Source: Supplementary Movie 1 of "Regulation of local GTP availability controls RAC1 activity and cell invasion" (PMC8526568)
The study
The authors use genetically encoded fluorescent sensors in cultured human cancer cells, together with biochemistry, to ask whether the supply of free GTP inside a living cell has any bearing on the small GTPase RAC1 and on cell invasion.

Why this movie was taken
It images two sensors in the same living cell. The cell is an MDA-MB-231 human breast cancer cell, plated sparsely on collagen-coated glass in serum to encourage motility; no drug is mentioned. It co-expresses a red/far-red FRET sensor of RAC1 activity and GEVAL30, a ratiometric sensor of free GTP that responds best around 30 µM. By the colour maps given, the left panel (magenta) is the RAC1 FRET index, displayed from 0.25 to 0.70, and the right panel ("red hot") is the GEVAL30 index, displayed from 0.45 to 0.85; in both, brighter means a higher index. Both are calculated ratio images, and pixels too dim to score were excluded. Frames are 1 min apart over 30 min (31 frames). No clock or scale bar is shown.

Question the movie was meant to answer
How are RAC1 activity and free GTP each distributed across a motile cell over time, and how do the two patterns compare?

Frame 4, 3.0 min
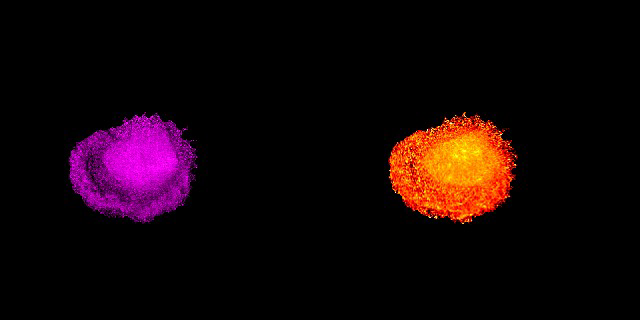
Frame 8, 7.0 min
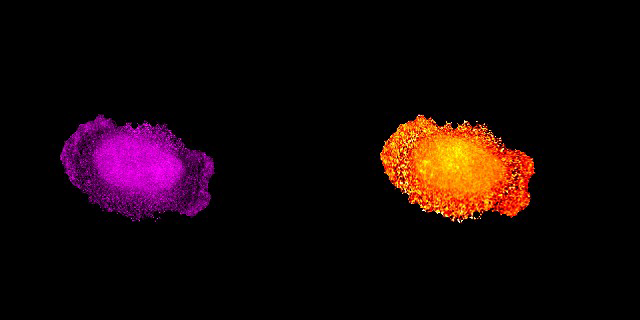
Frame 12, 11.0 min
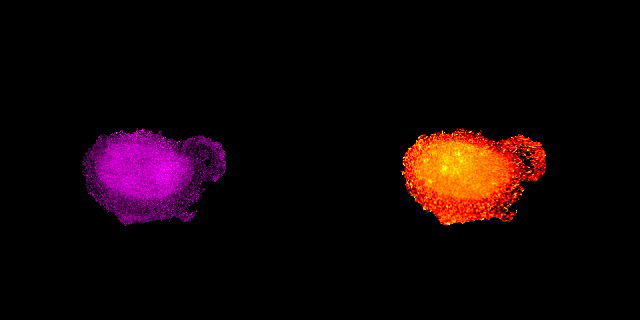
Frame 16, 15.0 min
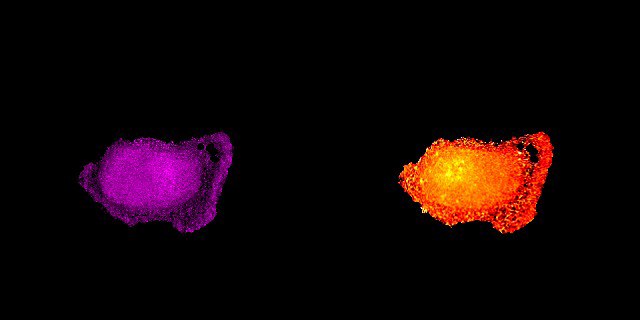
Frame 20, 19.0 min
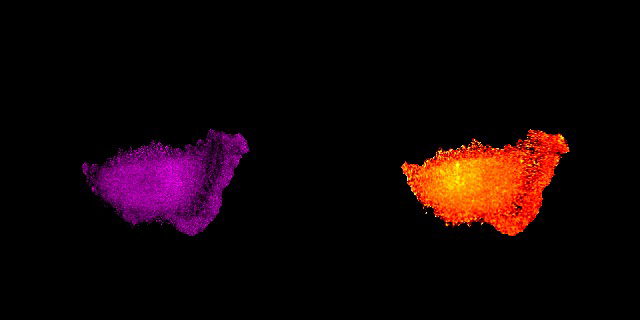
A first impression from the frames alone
GEVAL30 and RAC1 maxima separate within the body, and the GEVAL30 peak does not follow the polarity reversal. Frames: the indices broadly agree at 3-4 min. From about 13 min GEVAL30 is highest in a patch left behind toward the old front, while RAC1 is higher on the new-front side and, from about 23 min, low at the GEVAL30 patch. Established: small free nucleotides diffuse quickly, so a standing GTP difference would need local supply, consumption or restricted diffusion. Inference: the patch could follow the nucleus, perinuclear organelles or a GTP-producing pool. It could also be pH or sensor environment, because GEVAL sensors are built on a circularly permuted YFP and such fluorophores are pH sensitive.

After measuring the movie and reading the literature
GTP and RAC1 sensor hotspots separate in one cell
In one crawling cancer cell, the brightest GTP-sensor patch and the brightest RAC1-sensor patch lie in different parts of the thick cell body and did not swap sides when the cell reversed, but no control movie shows whether real GTP, an organelle or an imaging bias causes this.

What cannot be tested comes first. This is one cell with one reversal, with no GEVALNull movie, organelle marker, pH sensor, raw channel or rotated field. Two measurements also count against a purely cellular cause. GEVAL30 is higher on the left edge in 31 of 31 frames, whichever way the cell faces, and the offset between the two maxima lies near the camera x axis in frames 1-2 and 13-31 although the body turned.

The observation itself stands. Both sensors are brighter in the thick body than in the margin, but inside the body their maxima differ. In 18 of 18 frames from 14 to 31 they are at least 20 px apart at all 27 analysis settings, in a body about 90-120 px long; from frame 17 their brightest 15% areas never overlap. Late on, RAC1 at the GEVAL30 patch falls to the 14th-38th percentile of the deep interior. Both zones translate with the cell, and RAC1 texture follows it; GEVAL30 texture was inconclusive. Removing the peripheral ramp leaves the separation.

The link to polarity needs narrowing. In both pre-reversal frames RAC1 already lay to the right of GEVAL30, when the right was the rear. The maxima come close while the cell is round (frames 4-7), then separate again in the same direction. So GEVAL30 does not follow the reversal, as the first reader said, but neither does RAC1. When the left side grows again at the end they still do not swap.

The best-supported inference is two perinuclear structures or sensor environments. Perinuclear RAC1 activity is reported, and GEVAL signal tied to mitochondria and vesicles is reported in neurons. Autofluorescence or pH could raise the GEVAL30 ratio in a punctate organelle zone. The one GEVALNull image shown has no bright centre, a weak argument against that. A real GTP pool is possible but the least supported of the three main readings, behind organelle environment and imaging bias.

The paper reports similar patterns and a whole-cell r of 0.49; I recover 0.51. Figures 1-3 and Supplementary Figs 1 and 3 do not show interior zones. In this cell the whole-cell correlation coexists with displaced maxima because body and edge differ for both sensors. I do not claim an anticorrelated interior: correlation is negative in 16, 2 or 0 of 31 frames depending on the mask. Nor can one cell speak for the paper's other cells.

The deciding test is GEVALNull with organelle markers in reversing cells, with the field rotated and raw channels kept.

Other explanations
(a) Imaging bias (shading, channel shift or left-right ramp). For: GEVAL30 left edge higher in 31 of 31 frames; offset stays along camera x in frames 1-2 and 13-31; the correlation methods list background correction but not shading correction (although the earlier imaging section does list alignment and shading correction). Against: subtracting a plane fitted to the periphery leaves 28-33 px from frame 13 and accounts for only about 0.01 of the ~0.045 difference; RAC1 edge asymmetry has no consistent sign; RAC1 has a local dip and compact zone; offset is short and diagonal in frames 4-7. A channel-shift dipole in the interior could not be simulated without raw channels. About 0.18.
(b) True standing free-GTP pool. For: GEVAL30 is the GTP-responsive sensor; patch persists. Against: diffusion should flatten it without strong local supply or use; no Null in this cell. About 0.12.
(c) RAC1 activity relocating to the new front. Against: RAC1 was on that side in 2 of 2 pre-reversal frames. About 0.05.
(d) RAC1 sensor bleaching or chain imbalance. For: whole-cell index falls 0.53 to 0.42 while GEVAL30 stays 0.60-0.64; dual-chain design. May deepen the late RAC1 dip; does not explain frames 1-2. About 0.05 as the main cause.
(e) Motion between exposures: likely for the bright GEVAL30 rim in frame 3 only.
(f) Noise: rejected, since separation survives 27 of 27 settings in frames 14-31.

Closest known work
NEAREST: PMC8526568 (opened), same sensors and this movie; reports overall positive correlation. Left as new: displaced, finally non-overlapping interior maxima in 1 cell, coexisting with that correlation.
PMC5974301 (opened, passages): perinuclear Rac1 FRET activity in U2OS, citing juxtanuclear Rac1 activation in migrating fibroblasts; same kind of RAC1 zone, no GTP sensor.
PMC12972173 (opened, passages): GEVAL530 in neurons, free GTP colocalised in mitochondria and vesicular structures; other cell type and sensor affinity, no RAC1 sensor in the passages read.
PMC9886713 (opened, passages): review with preliminary GEVAL530 images, non-uniform GTP at soma edges and processes; no RAC1 comparison in the passages read.
PMC6646525 (opened, passages): Rho GTPase activity on endomembranes; no GTP measure in the passages read.
PMC3936235, PMC6240110 (abstracts only): nuclear Rac1 activity; Rac1 gradients peaking microns behind the front.
The original GEVAL paper was not retrieved by search, so its images and pH tests were not checked.

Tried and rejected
Panel misregistration: best shift 0,0. Single-pixel peaks and single thresholds: replaced by 27 settings. Camera ramp: tested by plane removal, not sufficient but not fully excluded after the 31-of-31 edge bias and offset-angle test. 'Offset rotates with the body': came out against (SD 24 to body, 19 to camera). 'Anticorrelated interior': dropped, mask-dependent. 'RAC1 follows the new front': dropped because of frames 1-2. 'Separation fully back by frame 8-9': narrowed, robust only from frame 14. GEVAL30 texture tracking: inconclusive, several small-overlap false matches. Nucleus identification: unresolved.

